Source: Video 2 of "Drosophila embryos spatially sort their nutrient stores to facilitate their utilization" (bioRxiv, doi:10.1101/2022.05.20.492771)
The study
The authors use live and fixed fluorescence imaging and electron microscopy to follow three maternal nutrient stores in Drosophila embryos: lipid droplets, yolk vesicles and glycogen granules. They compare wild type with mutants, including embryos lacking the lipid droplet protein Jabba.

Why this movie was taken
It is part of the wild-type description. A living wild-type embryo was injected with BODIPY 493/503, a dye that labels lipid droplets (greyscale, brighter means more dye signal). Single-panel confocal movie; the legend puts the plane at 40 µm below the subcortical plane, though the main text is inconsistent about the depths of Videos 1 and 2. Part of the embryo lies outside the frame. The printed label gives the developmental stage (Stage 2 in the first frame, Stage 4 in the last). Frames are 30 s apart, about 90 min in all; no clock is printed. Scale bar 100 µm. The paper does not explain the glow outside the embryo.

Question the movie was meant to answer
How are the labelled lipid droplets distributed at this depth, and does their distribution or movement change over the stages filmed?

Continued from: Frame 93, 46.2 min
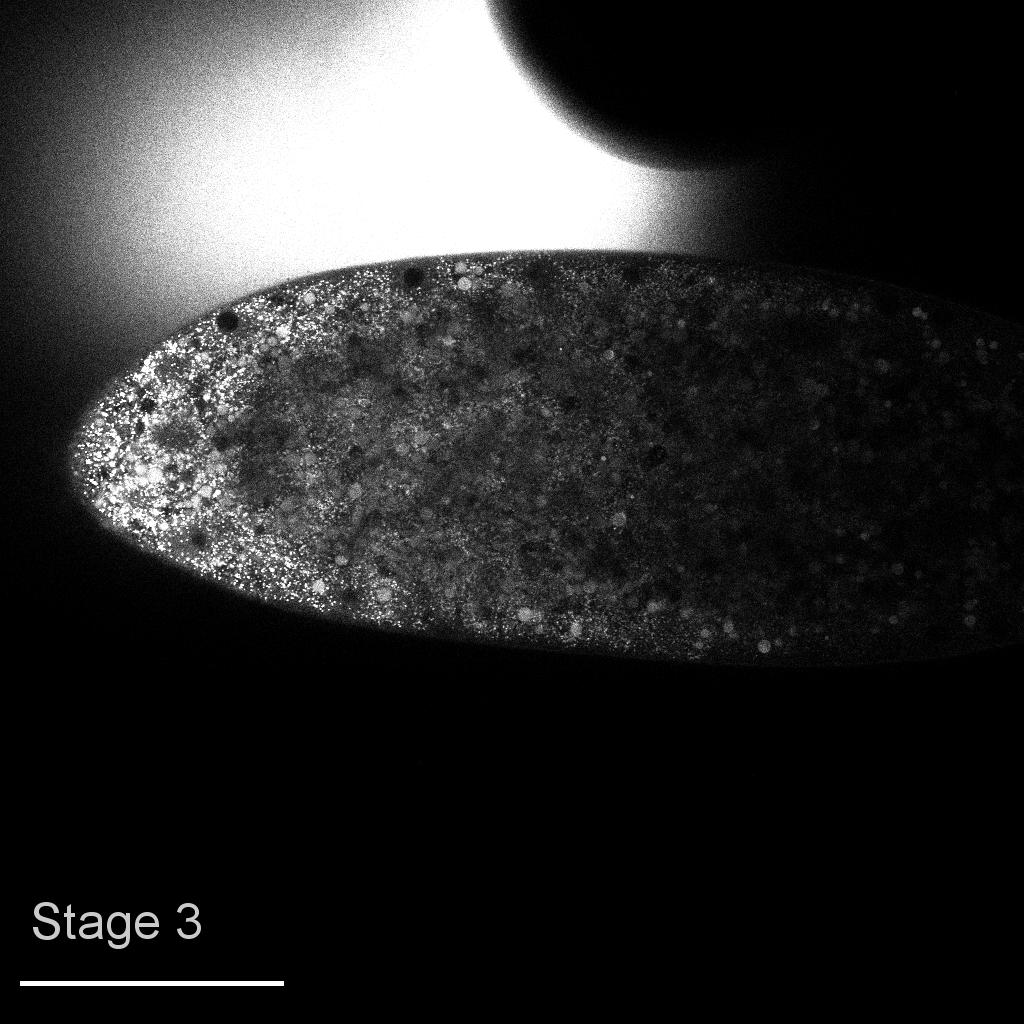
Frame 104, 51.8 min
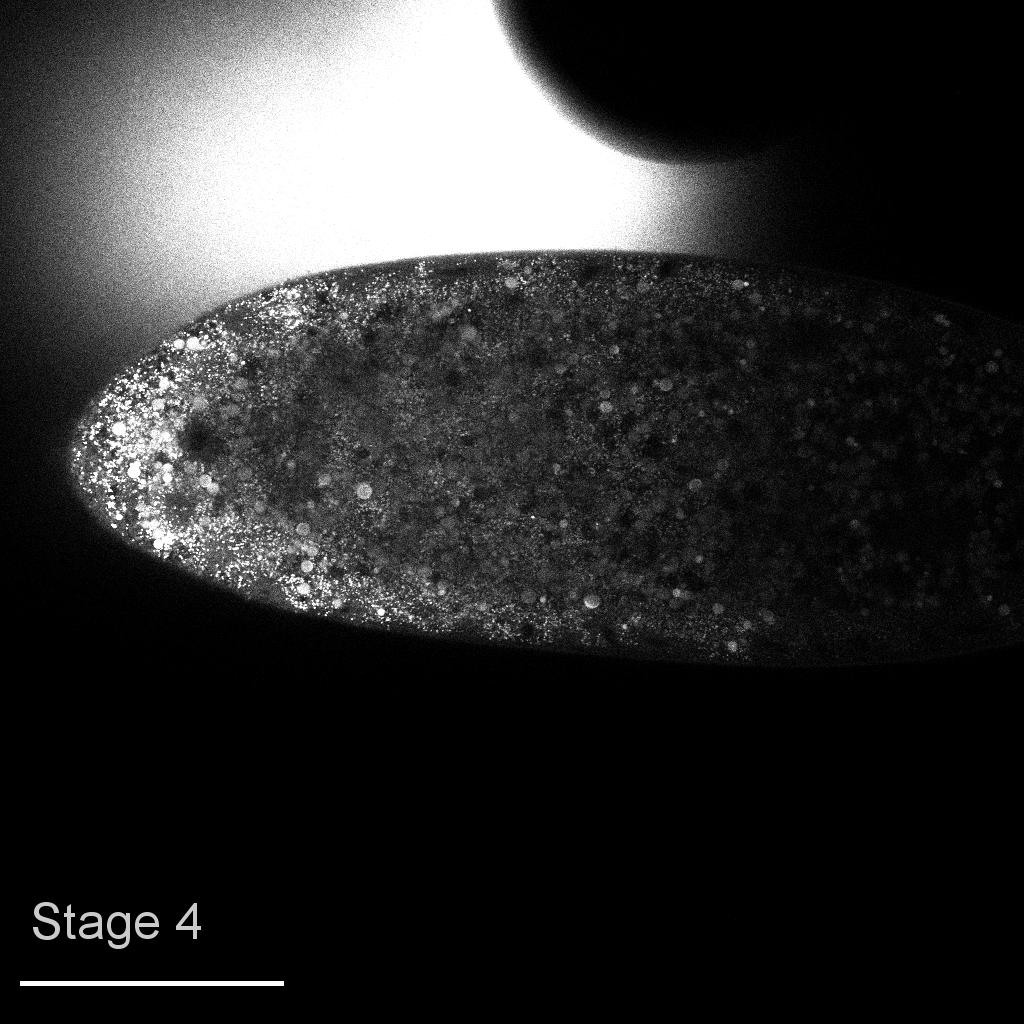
The cortical nuclei have probably entered mitosis, as another contraction draws the peripheral cytoplasm away from the pole. The dark bodies beneath one flank, about 8–10 µm across and mostly 35–50 µm apart, are round to 48 min. From about 49 min one draws out along the surface, reaching nearly four times as long as wide by 51.8 min, while its neighbours shrink or blur, which suits spindles forming in dividing nuclei, although chromatin is unlabelled. Over 47–51 min both flanks, bodies included, slide toward mid-embryo by roughly 20–30 µm while the axis stays nearly still; the flow turns poleward from about 51.3 min. The label passes to Stage 4, the syncytial blastoderm, in the middle of this.

Meanwhile the droplet layer along one flank near the pole becomes denser, with a clearer inner edge, so the loosening at 42–46 min was partly temporary. A diffuse domain about 15 µm across at the inner edge of the polar cap darkens from 49 min and is carried about 10 µm inward; it may be an energid left behind in the yolk, but no nuclear marker tests that.

More faint yolk vesicles are detectable past mid-embryo, probably through continued BODIPY spread.

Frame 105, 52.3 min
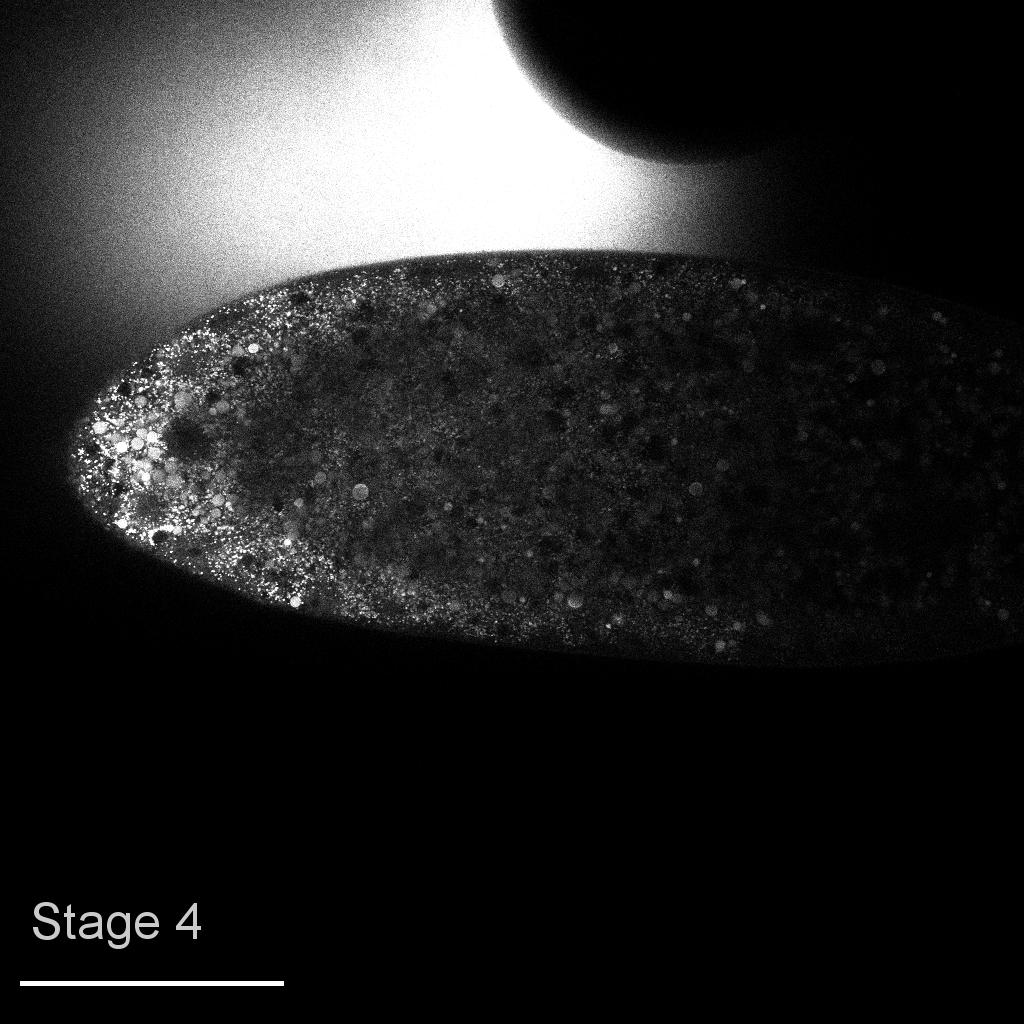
The embryo's peripheral cytoplasm surges toward the pole, carrying yolk along with it. Yolk vesicles and droplets on both flanks move several micrometres poleward in 30 s, whereas two vesicles near the long axis move 2 µm or less. This sheared pattern, at roughly 0.1–0.3 µm/s, suits bulk flow driven at the cortex rather than motor transport of individual droplets, though neither actomyosin nor motors are labelled. It follows the outward slide of the last minutes just as the dividing nuclei blur, and in other work syncytial nuclei shift collectively along the long axis after the onsets of metaphase and anaphase [PMC3813724]. The dark domain behind the polar cap keeps its size but moves back about 4 µm, partly reversing its earlier inward shift, so that shift alone is weak evidence for energid migration.

Inside the cap, labelled yolk vesicles crowd together next to the domain, new dark bodies appear among the droplets, and a dense droplet cluster on the neighbouring flank disperses. So much turnover probably includes movement through the plane. Embryo and surrounding glow also dim together by about a quarter in this single step, as a change in imaging would cause, so droplet loss or release cannot be inferred. The overall peripheral enrichment persists.

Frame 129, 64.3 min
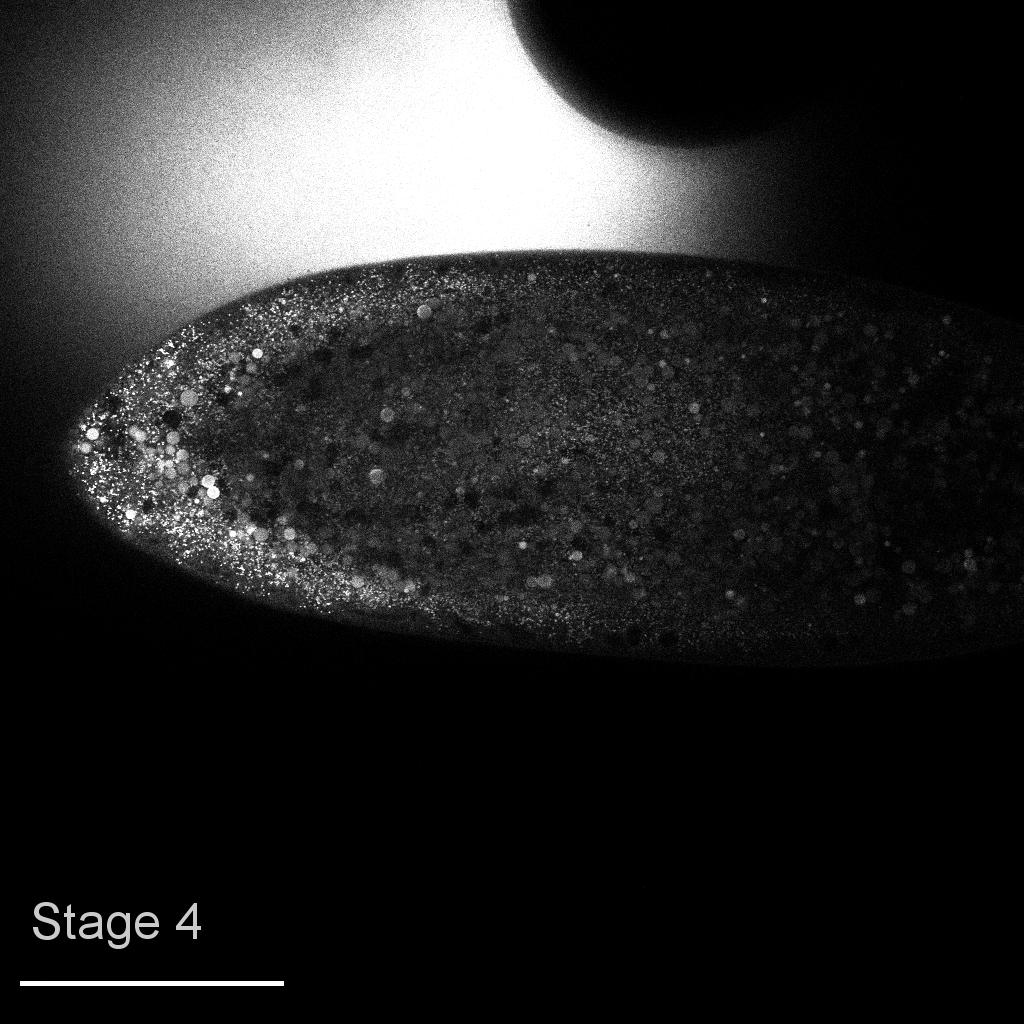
The cortical nuclei probably complete one cycle and enter the next mitosis, with the cytoplasm swinging in step. The poleward surge ends by about 54 min. Small dark bodies then appear just under the surface and grow to 7–8 µm by 58–60 min, more numerous than in the previous row. From about 61 min they shrink, flatten and fade, reaching a second loss by 63–64 min, roughly 12 min after the first; this suits nuclear envelope re-formation, interphase growth and renewed breakdown, although chromatin is unlabelled.

Both flanks flow away from the pole from 54 to 58 min, by about 18–25 µm, pause, then slide away again from 60 to 62.5 min as the bodies fade, by 14–25 µm over 60.3–62.3 min, while a yolk vesicle near the axis stays within about 5 µm. By 64 min the interior near the pole has reversed poleward.

The droplet cap follows this cycle. It deepens to roughly 65 µm with a blurred inner edge by 56 min, then tightens to about 40–50 µm by 62–64 min, with labelled yolk vesicles crowding its inner edge, although its contents are leaving along the flanks; replacement from another depth is likely. The dark domain behind the cap is gone by 54.3 min, weakening the energid interpretation. Past mid-embryo, more yolk vesicles become visible, probably through dye spread.

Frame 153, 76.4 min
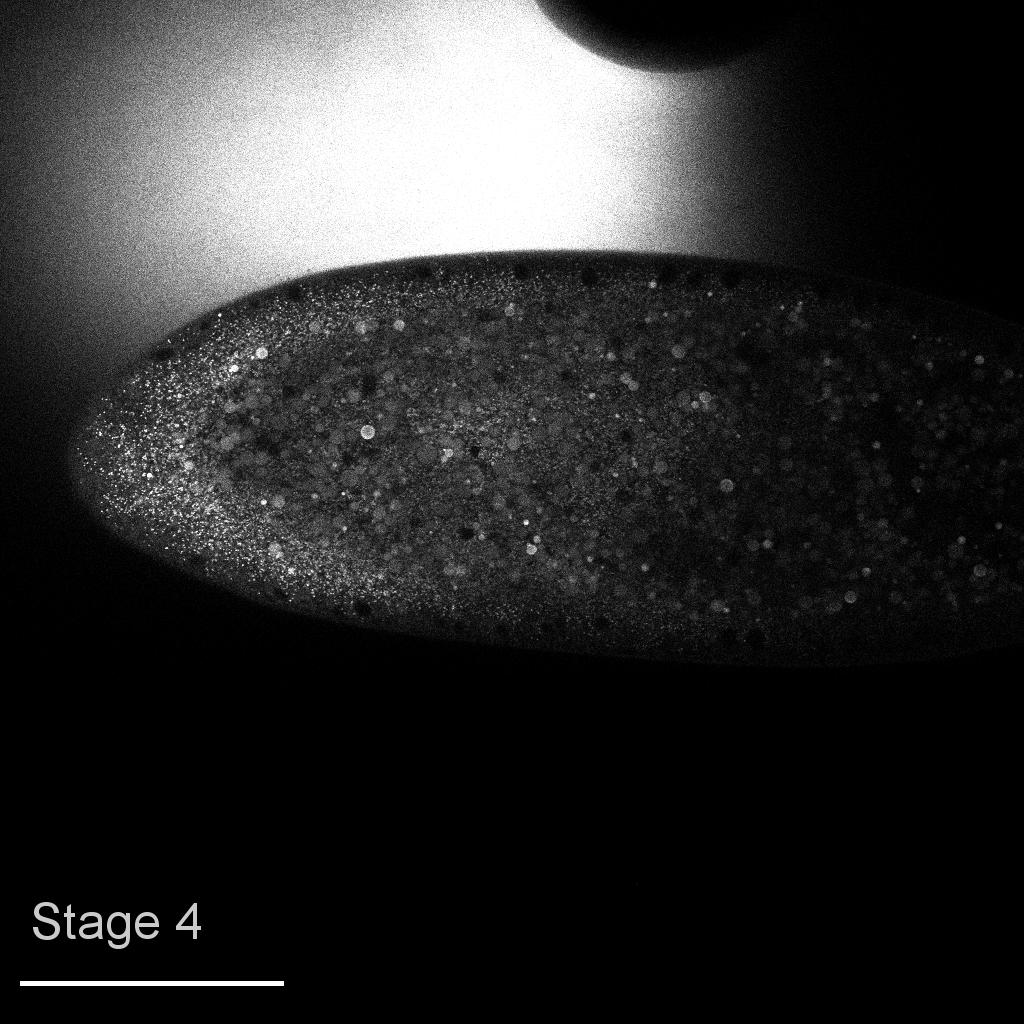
The embryo settles into the layered syncytial blastoderm, with nuclei in a clear cortical rim, droplets beneath them and yolk innermost. First the cytoplasm surges poleward until about 66.5 min, and labelled yolk vesicles clear from the polar tip. Small dark bodies are back by 67 min and, from about 68 min, line up just under the surface around the pole and along both flanks, most plainly at 70–74 min, when they are uniform and roughly 6–8 µm across. About 18 lie along the filmed outline, against 11–14 one cycle earlier and about 9 before that, so the row thickens as a dividing nuclear layer should, although chromatin is unlabelled. A droplet-poor rim about 10 µm deep forms with them.

Both flanks flow away from the pole from 66.5 to 71 min and again, faster, from 74 to 77 min. As the second pulse peaks, the bodies fade at the pole by 76.4 min but persist along the flanks. This suits nuclear envelope breakdown in a mitotic wave, since these divisions start at the poles in other work [PMC3616919], though flow through the plane could contribute.

Diffuse dark domains also reappear in the interior at 66–72 min and then fade; these may be yolk nuclei with their asters, although no marker tests that.

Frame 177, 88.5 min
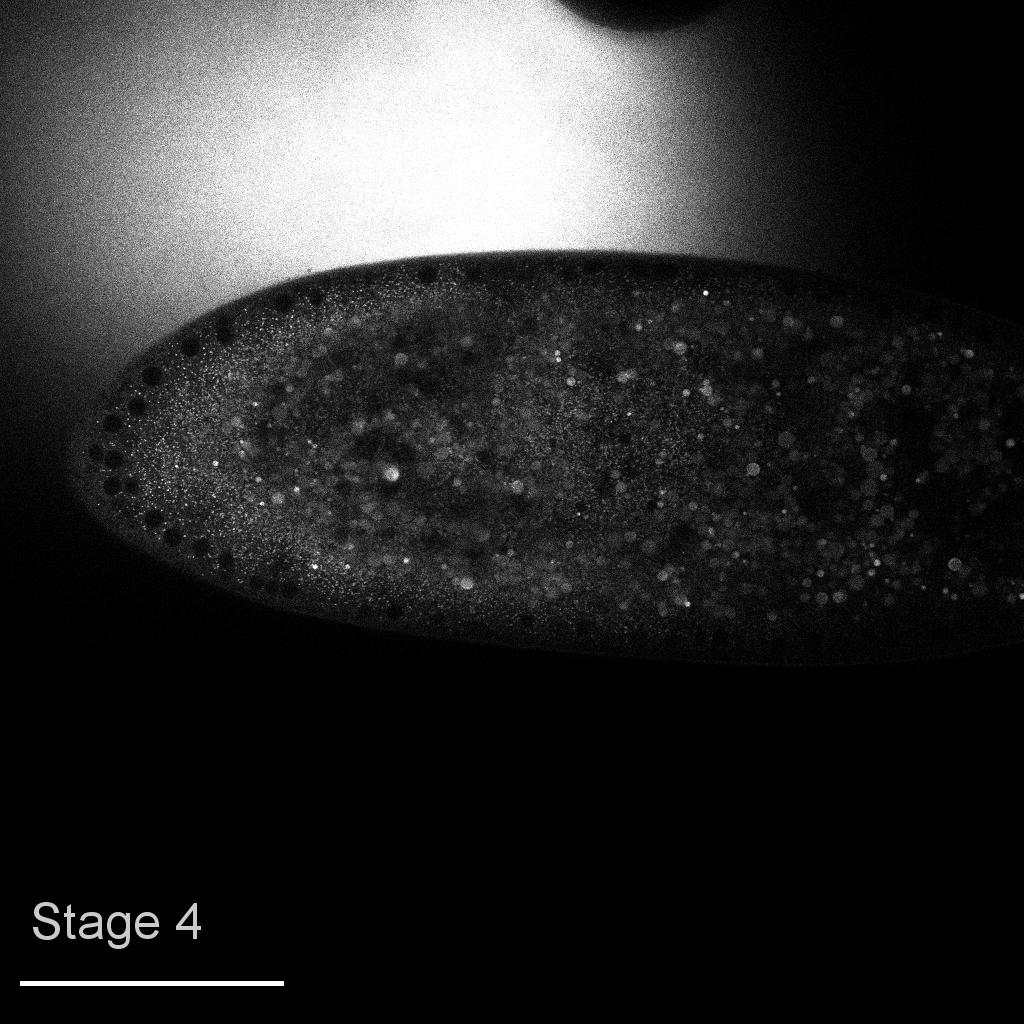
The embryo's cortical nuclei have probably finished a division and re-formed. Around the pole, dark bodies are scarce at 76–78 min, return as small discs roughly 4 µm across at 80.4 min, then enlarge to about 7–8 µm by 88.5 min in an evenly spaced row, again closer together than before. Loss, return and growth suit nuclear envelope breakdown, mitosis and interphase swelling, although chromatin is unlabelled.

The cytoplasm swings with this division. Between about 77.5 and 82 min both flanks surge poleward by roughly 40 µm, at up to about 0.27 µm/s, while the axis hardly moves; from 82 to about 87 min they flow back toward mid-embryo by a similar distance on one flank and less on the other. The surge begins while polar bodies are missing and ends as small ones return, so it probably accompanies mitotic exit.

The droplet layer shifts inward with the cycle. At 78.4 min it is compact and sharp-edged, with bright yolk vesicles along its inner border; by 84–88 min its inner edge is blurred and 15–20 µm deeper at the pole, while the droplet-poor rim there deepens to about 25 µm. Growing nuclei and cortical flow probably displace droplets, though motors could contribute. The dimming may reflect dispersal, BODIPY redistribution or bleaching, so it does not show droplet consumption.

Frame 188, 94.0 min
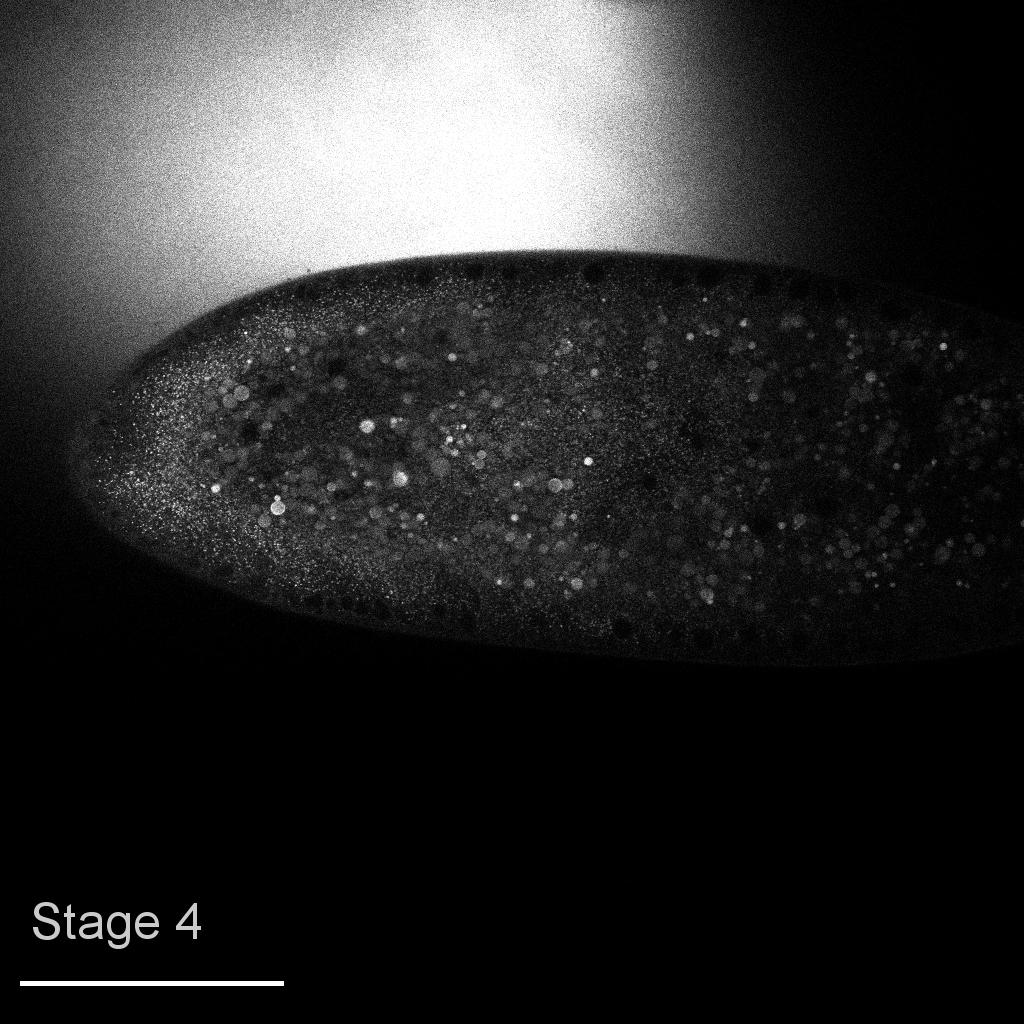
The embryo's cortical nuclei are probably entering another mitosis, while cytoplasmic flow again draws the peripheral layer away from the pole. At 91–92 min several dark bodies around the pole become pointed or elongated, as forming spindles would appear, then fade by 93–94 min, while many along the flanks remain visible. This loss, about 16–17 min after the previous one, repeats the pole-first pattern and suits a mitotic wave in a late syncytial cycle, although chromatin is unlabelled and focal shift could contribute. The bodies that persist slide down both flanks with the surrounding cytoplasm, by about 15 µm on one side and 25 µm on the other, as at the earlier losses.

From about 91.5 min, droplets reoccupy the polar rim. By 94 min the cap's inner edge is sharper and roughly 15 µm closer to the pole, while a yolk vesicle near the axis moves only about 3 µm, slightly away from it. Because the visible flow leaves the pole, the droplets tightening the cap were probably brought up from another depth, as a deep poleward return stream would do. The inward droplet shift of the last interphase was therefore largely reversible.

Across the stages filmed, droplets have stayed enriched at the periphery while being repeatedly displaced, with yolk vesicles increasingly filling the interior.

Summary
The embryo is a syncytium whose dividing nuclei share maternal lipid droplets and yolk. Its droplets stayed concentrated in a peripheral layer, strongest near the filmed pole, while rhythmic flow repeatedly shifted them. In Stage 2 the contents flowed away from the pole in pulses peaking near 5, 13 and 22 min, each of the first two followed by a weaker return, probably through cortical contraction; BODIPY was also spreading. At 29–38 min, spaced droplet-poor domains, probably energids moving outward, occupied the interior. They faded by about 40 min, as a brief poleward jolt coincided with the change to Stage 3, and yolk vesicles and droplets filled the interior.

From about 42 min, dark bodies lay in a row beneath the surface, probably cortical nuclei. They were lost and re-formed around 52, 64 and 77 min, more closely spaced each time, and faded at the pole again by 94 min, as mitosis would predict. Each loss coincided with flank flow away from the pole, and the first three were followed by a fast poleward surge. The end state is layered: a nuclear rim, droplets beneath it, yolk innermost. Nuclei, motors and actomyosin were unlabelled.

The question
This movie answers the question partly. Labelled droplets are enriched peripherally at this depth in every stage, as a flank band at 0 min and a polar cap at 11.1, 46.2, 64.3 and 94.0 min. A sparser interior population persists. Droplets move mainly as bulk, pulsed flow along the long axis, strongest near the flanks, and the distribution changes by repeated, partly reversible displacement. By 94.0 min a droplet-poor nuclear rim lies outside the layer and a yolk-rich core inside it.

The polar cap thickened or tightened even while its contents flowed away along the flanks, so droplets probably arrived from another depth, which fits deep flow toward the pole but was not seen directly. The movie cannot separate absolute droplet abundance from uneven dye delivery, especially past mid-embryo. Dimming does not show consumption; one step at 52 min dims the surroundings too, as an imaging change would. At 30 s intervals motor-driven runs of single droplets cannot be judged.

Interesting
1. Yolk vesicles label unequally: many are faint, a few very bright and some dark (64.3 and 94.0 min). This could mean differing lipid content, maturation or dye access. The heterogeneity is clear, its cause uncertain. Fixed staining with full dye access, plus a yolk-protein marker and correlative electron microscopy, would test it.

2. Presumed cortical nuclei vanish at roughly 52, 64, 77 and 93 min, at intervals lengthening from about 12 to 16 min, and flow reverses around the first three losses: away from the pole as nuclei fade, then quickly back. Mitosis may pace droplet packing through the cortex. I am confident of the timing, less of causation. Histone-RFP with labelled droplets and myosin, then local myosin inhibition, would test it.

3. Droplet label looks coarse and clumped at 0–11 min but finer and more evenly dispersed by 94 min. Clusters may break up as the syncytium matures. Confidence is low, because dye loading, brightness and focus also change. High-resolution imaging of a genetically tagged droplet protein, with staged electron microscopy, could measure cluster size.

